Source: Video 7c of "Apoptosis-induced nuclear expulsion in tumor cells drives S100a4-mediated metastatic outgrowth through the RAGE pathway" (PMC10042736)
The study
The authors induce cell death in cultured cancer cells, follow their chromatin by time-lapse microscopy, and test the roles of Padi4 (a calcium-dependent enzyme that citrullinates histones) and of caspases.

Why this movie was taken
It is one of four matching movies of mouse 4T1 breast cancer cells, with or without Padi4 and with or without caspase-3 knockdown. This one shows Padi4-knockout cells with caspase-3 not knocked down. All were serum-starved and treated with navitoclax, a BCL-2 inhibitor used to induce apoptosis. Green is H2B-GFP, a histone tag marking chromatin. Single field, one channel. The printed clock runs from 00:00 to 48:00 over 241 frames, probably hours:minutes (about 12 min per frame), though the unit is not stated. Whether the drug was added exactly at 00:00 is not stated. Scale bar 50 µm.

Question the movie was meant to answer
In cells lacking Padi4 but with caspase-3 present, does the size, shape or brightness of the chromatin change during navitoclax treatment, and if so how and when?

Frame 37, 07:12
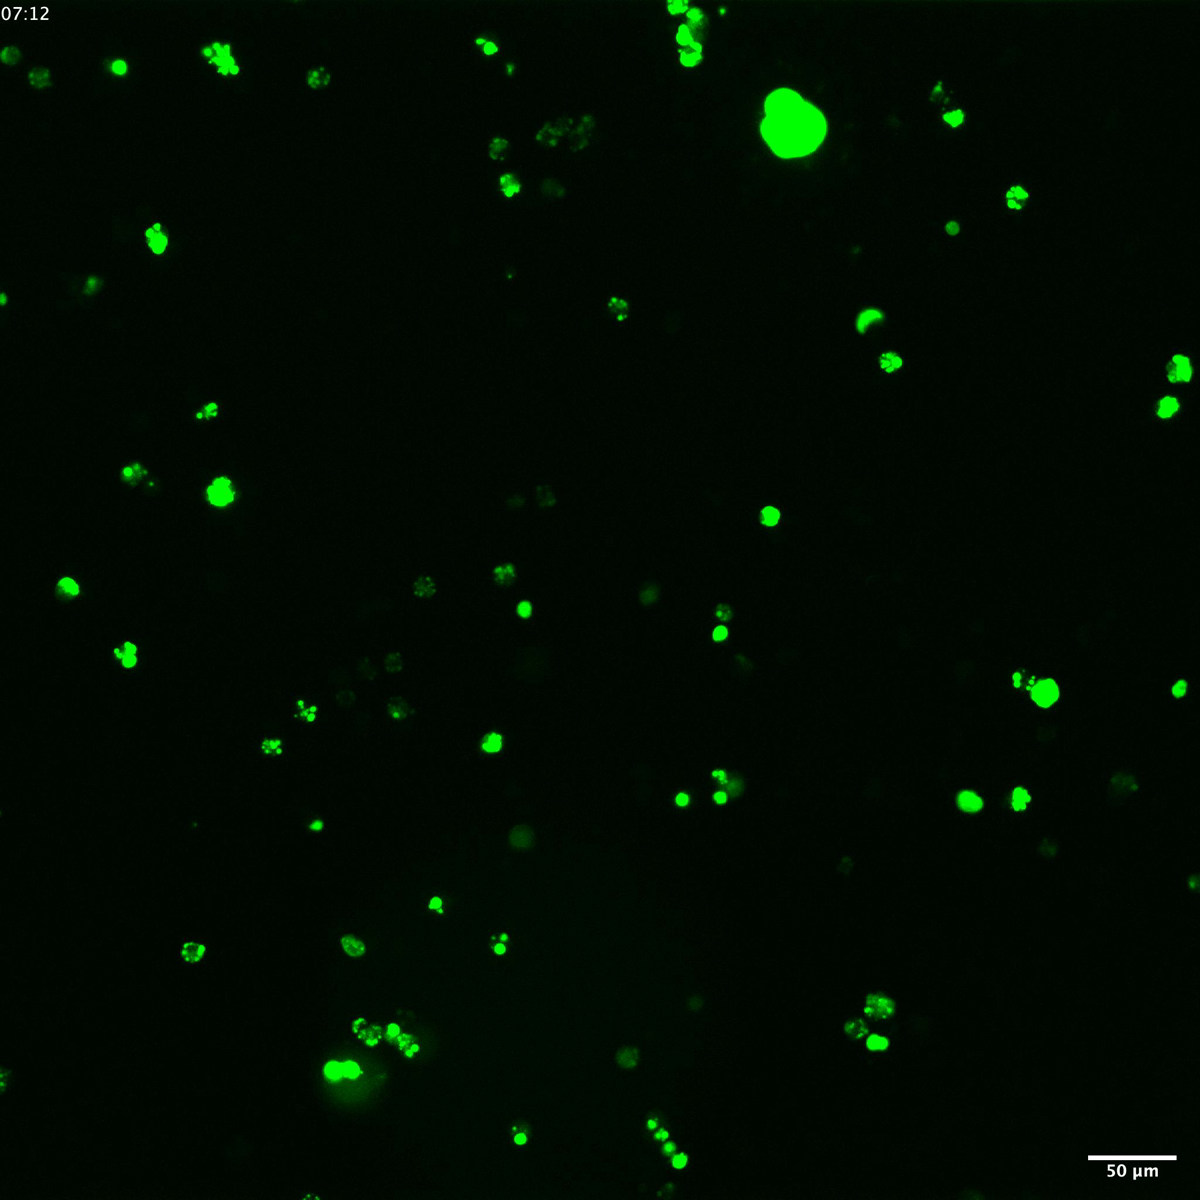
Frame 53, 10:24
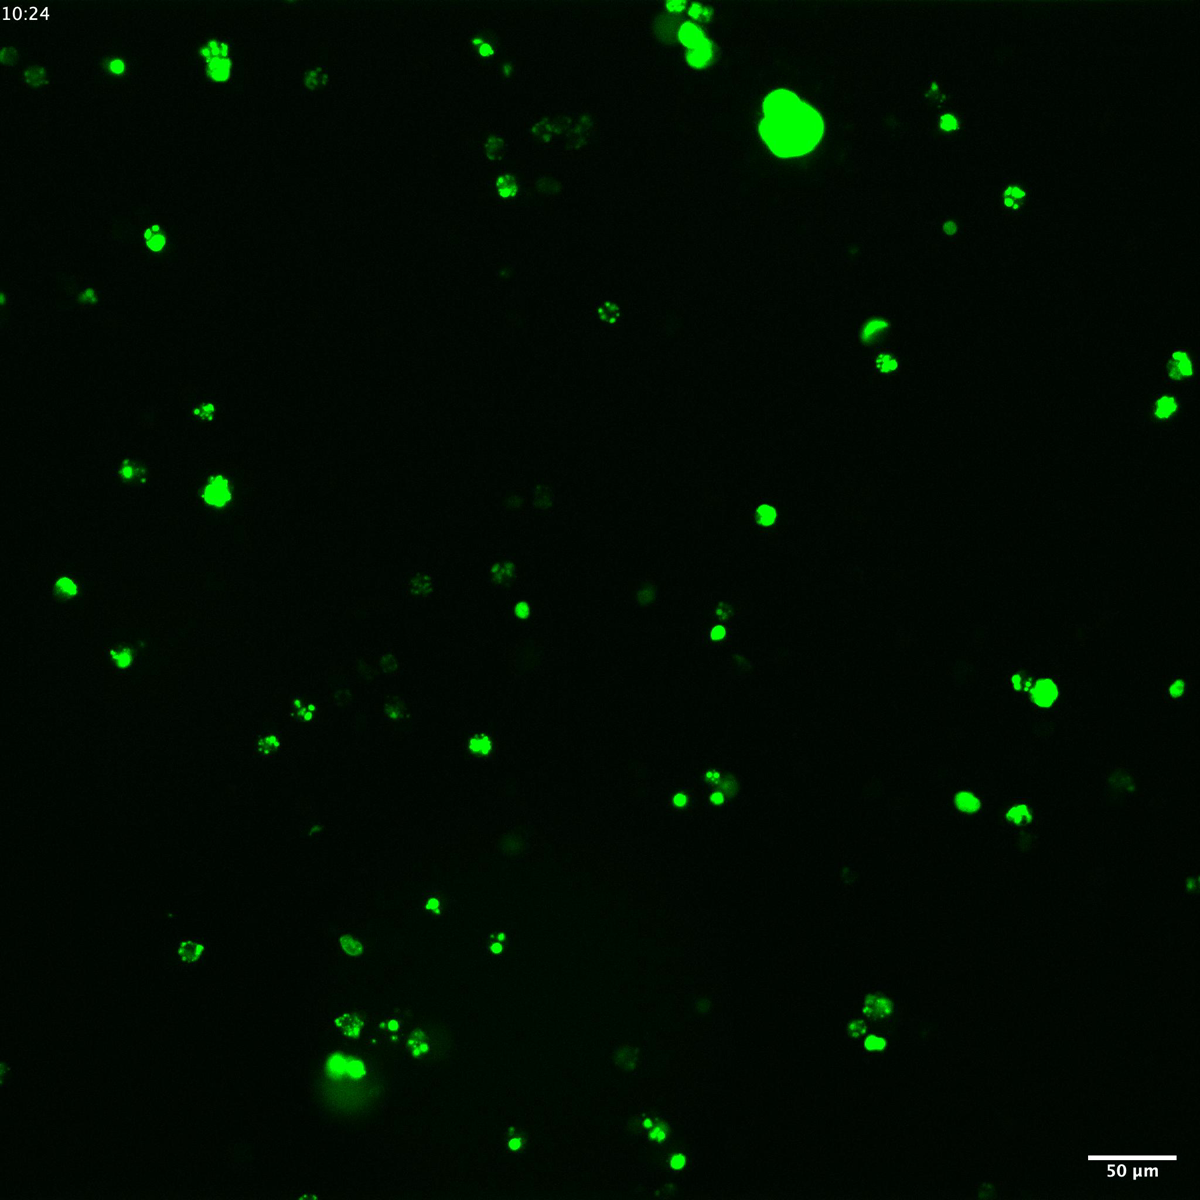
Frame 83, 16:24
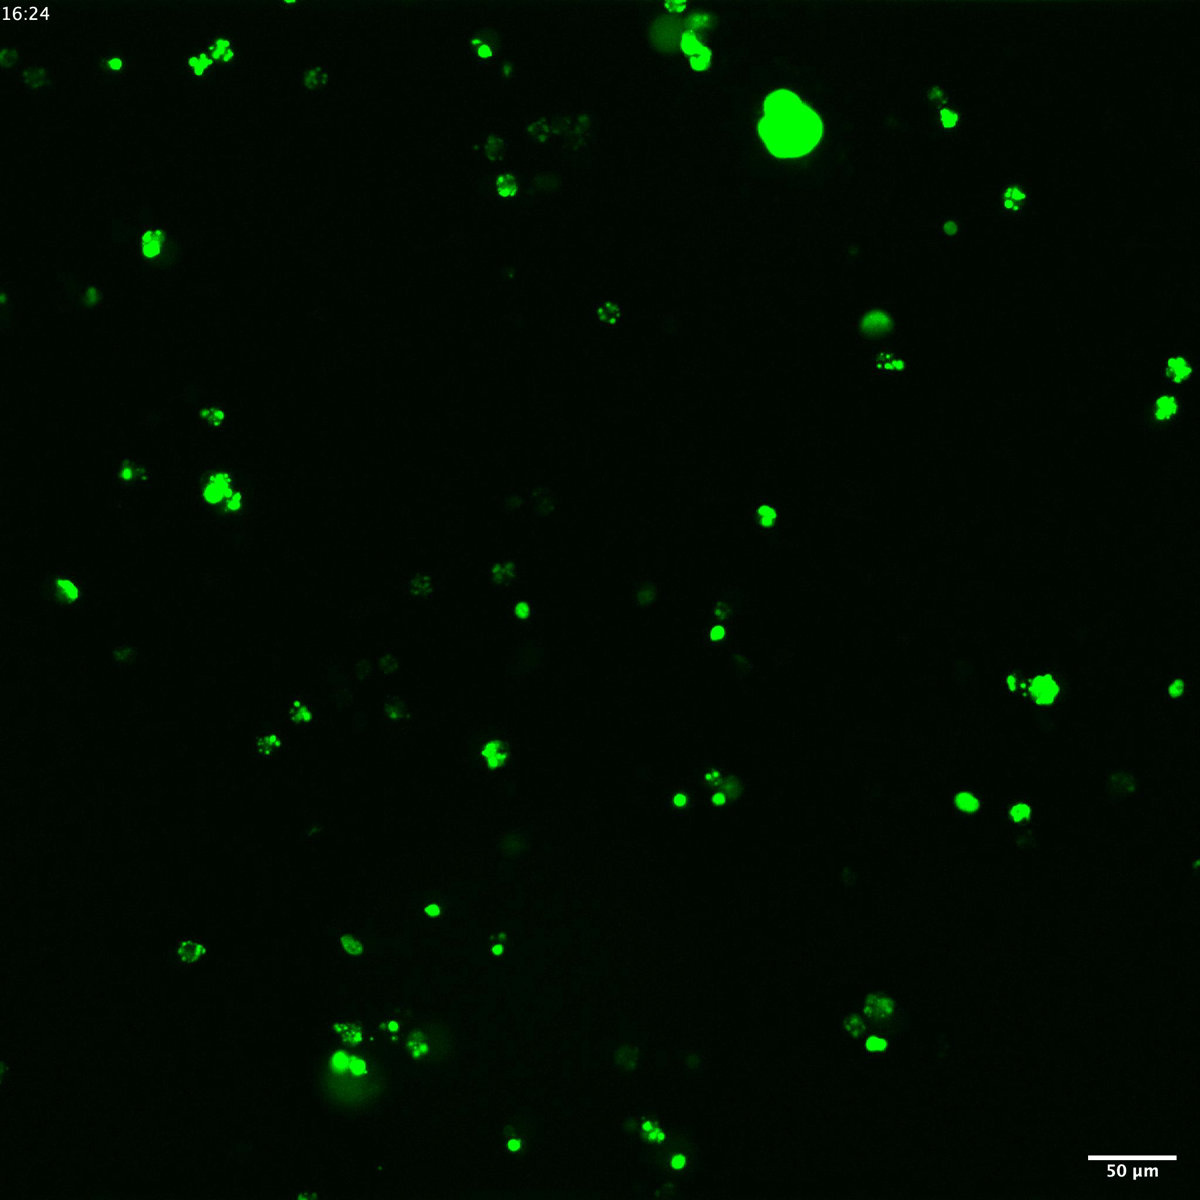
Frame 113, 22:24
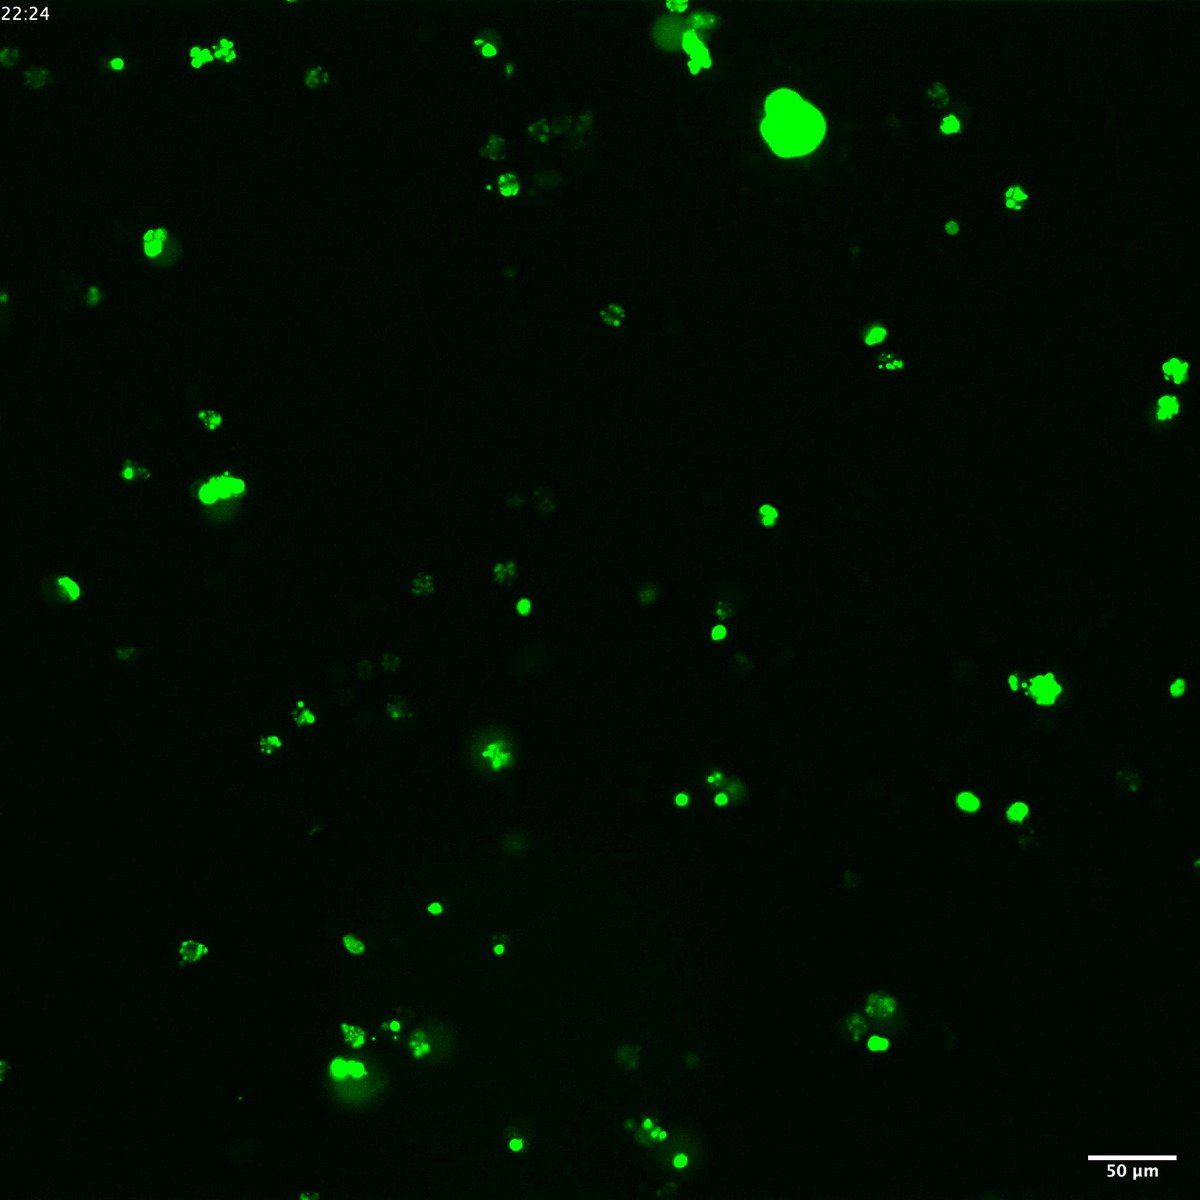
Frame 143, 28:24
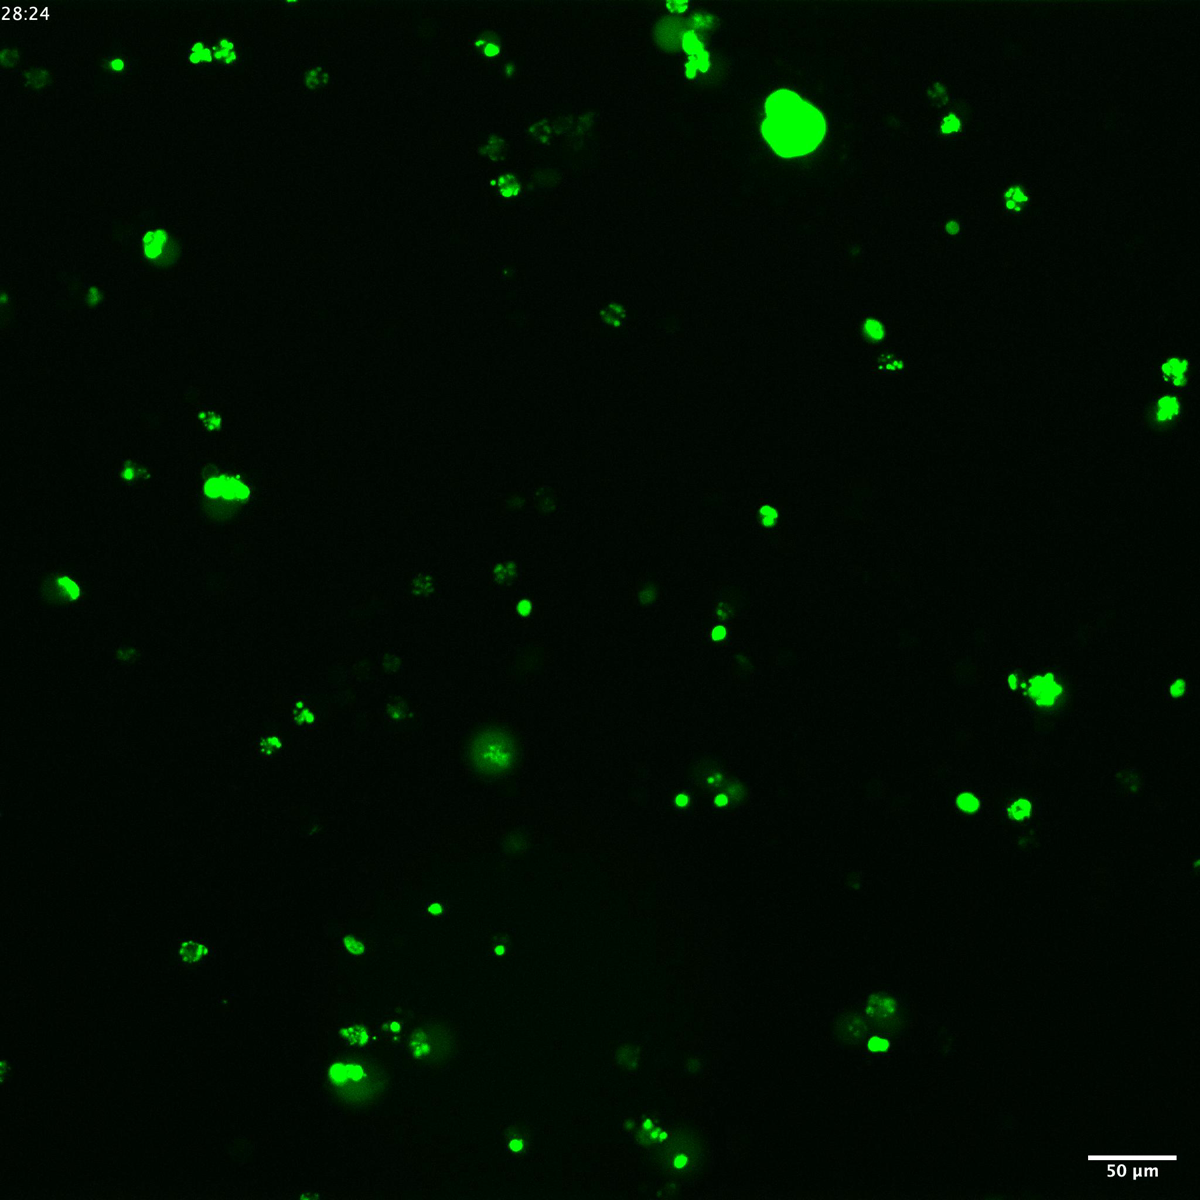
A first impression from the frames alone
Released H2B-GFP is held in haloes for tens of hours. Seen: the lower-left halo appears within one 12-minute step near 06:24 and is still present at 47:48, and the upper-edge sphere also lasts to the end. Established: plasma membrane failure in secondary necrosis normally lets soluble proteins escape. Inference: the halo is either enclosed by a still-tight membrane or bound to something too large to leave, such as chromatin fragments or a protein ghost of the cell. If the membrane is tight, calling these haloes secondary necrosis is wrong. If it is open, the histone is trapped on a matrix. Either would affect how much chromatin dying tumour cells release.

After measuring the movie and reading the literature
Dead cancer cells hold histone in membrane-like balloons
After drug-induced death, some cancer cells keep fluorescent histone in a round balloon beside the body for many hours, although in some of the balloons measured part of that light is lost over time.

What cannot be decided comes first: no movie has an impermeant dye, dextran, FRAP or DNase, so whether these haloes are sealed by membrane or trapped on a matrix is untested.

What is seen: dim round haloes of H2B-GFP form beside compact dead cells and persist. The lower-left halo starts at frame 33 (06:24) and fills over about two hours; the upper sphere grows gradually between frames 47 and 69. All four haloes followed in this movie are present at frame 238. Frame 1 is a copy of frame 62, so haloes at '00:00' are not early.

Movie 8a (4T1, navitoclax) adds brightfield. Three of three fitted green spheres lie inside smooth thin outlines beside granular corpses. This makes secondary-necrotic ballooning the best reading, and defocus a poor one, although field sharpness did fall while the main-movie upper sphere grew. Linking the main haloes to these balloons is inference.

Retention is mixed. I fitted five balloons. Two had no net loss: the main upper sphere (24,299 to 25,240 over about 32 h, after a peak of 31,055) and a low-contrast balloon in 8a (7,356 to 7,280 over 13 h, poor fit quality). One is ambiguous: level from frame 79 (11,925 to 11,988), but down a third from frames 81-85. Two lost light: one in 8a held for about 16 h and then lost about half, and the lower-left halo apparently lost 59%, though saturated bodies mask it. Four of five shrank while growing denser. So the histone is held for many hours, but leak-tightness is not general. Slow leakage, resupply, or a condensing gel remain possible. An outline with almost no green also persists, so an outline alone does not prove retention.

Similar spheres occur in Padi4-wild-type cells. In the two caspase-3-knockdown movies the six candidates viewed were unclear, at least one in each ambiguous; I make no claim about caspase-3.

The first reader was right about the haloes and partly right about retention. The conclusion that a tight wall would make 'secondary necrosis' wrong does not follow, since membranes leaky to small solutes can keep large proteins in.

The nearest paper I opened shows caspase-3-driven ballooning; what remains new is histone followed inside balloons for many hours. The source paper reports gasdermin cleavage and plots chromatin area; the supplement had no match. Figs. 3-7 and Extended Data Figs. 1 and 4-10 were not opened because calls ran out. The practical point is modest: a pale sphere may be enclosed, not released, histone, and a dye test would tell.

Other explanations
1) Gel, matrix or protein ghost with an open membrane (about 25%). For: shrinkage, slow partial loss and sticky histones all fit. Against: smooth outline, even fill. Not excluded. 
2) Light from a cell out of focus (about 5%). For: soft lower-left edge; blurred moving cells earlier at that site; sharpness fell as the upper sphere grew. Against: haloes stay fixed to their bodies; steady sharpness at lower-left onset; upper-sphere edge sharpens; matching outlines in 8a. 
3) Glare from saturated bodies (under 2%): one-sided, and absent beside the same saturated pair at f29-31. 
4) Slow leakage balanced by resupply from the body (about 10%, can overlap with 1 or the balloon). Not excluded: cores saturate in the main movie, and body light was not measured in 8a. 
5) Padi4-dependent nuclear expulsion: cannot be the only cause if the panel is knockout as captioned; similar spheres occur in the wild-type panel 7a.

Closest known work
Nearest opened: PMC5216131 (passages): caspase-3 cleaves DFNA5/GSDME, causing membrane ballooning and LDH release after apoptosis. Same: blebbing then ballooning of dying cells. Left as new: histone-GFP followed inside a balloon for many hours, with shrinkage. 
PMC12401683 (passages): NINJ1 controls lysis and content release of apoptotic bodies, with dextran exclusion. Same: dead-cell vesicles can stay closed. Differs: isolated macrophage vesicles; no histone time course in passages read. 
PMC10657445 (passages): NINJ1-dependent permeabilisation and DAMP release in secondary necrosis and other necrosis. Differs: no histone balloons in passages read. 
PMC7162453 (abstract only): doxorubicin moves H2B into cytoplasm; no death balloon. 
PMC12317086 (abstract only): proteomics of nuclear expulsion products. 
PMC10042736: source paper. The search covered openly licensed titles and abstracts only.

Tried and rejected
First balloon detector gave no output. The second recovered both named haloes but gave 7, 27, 9 and 10 candidates in main, 7a, 7b and 7d; these include moved or blurred cells and are not used as balloon counts. A caspase-3 requirement suggested by 7b and 7d was dropped because some candidates there are ambiguous. The dim object near (497,843) was already present at f26 and uninformative. Core-to-halo transfer was not measurable because cores saturate. Frames 1 and 241 excluded; frame 1 of 7a and 7b copies their frame 241. My first wording, 'no leak', was too strong: B3 and B1 baselines speak against it.

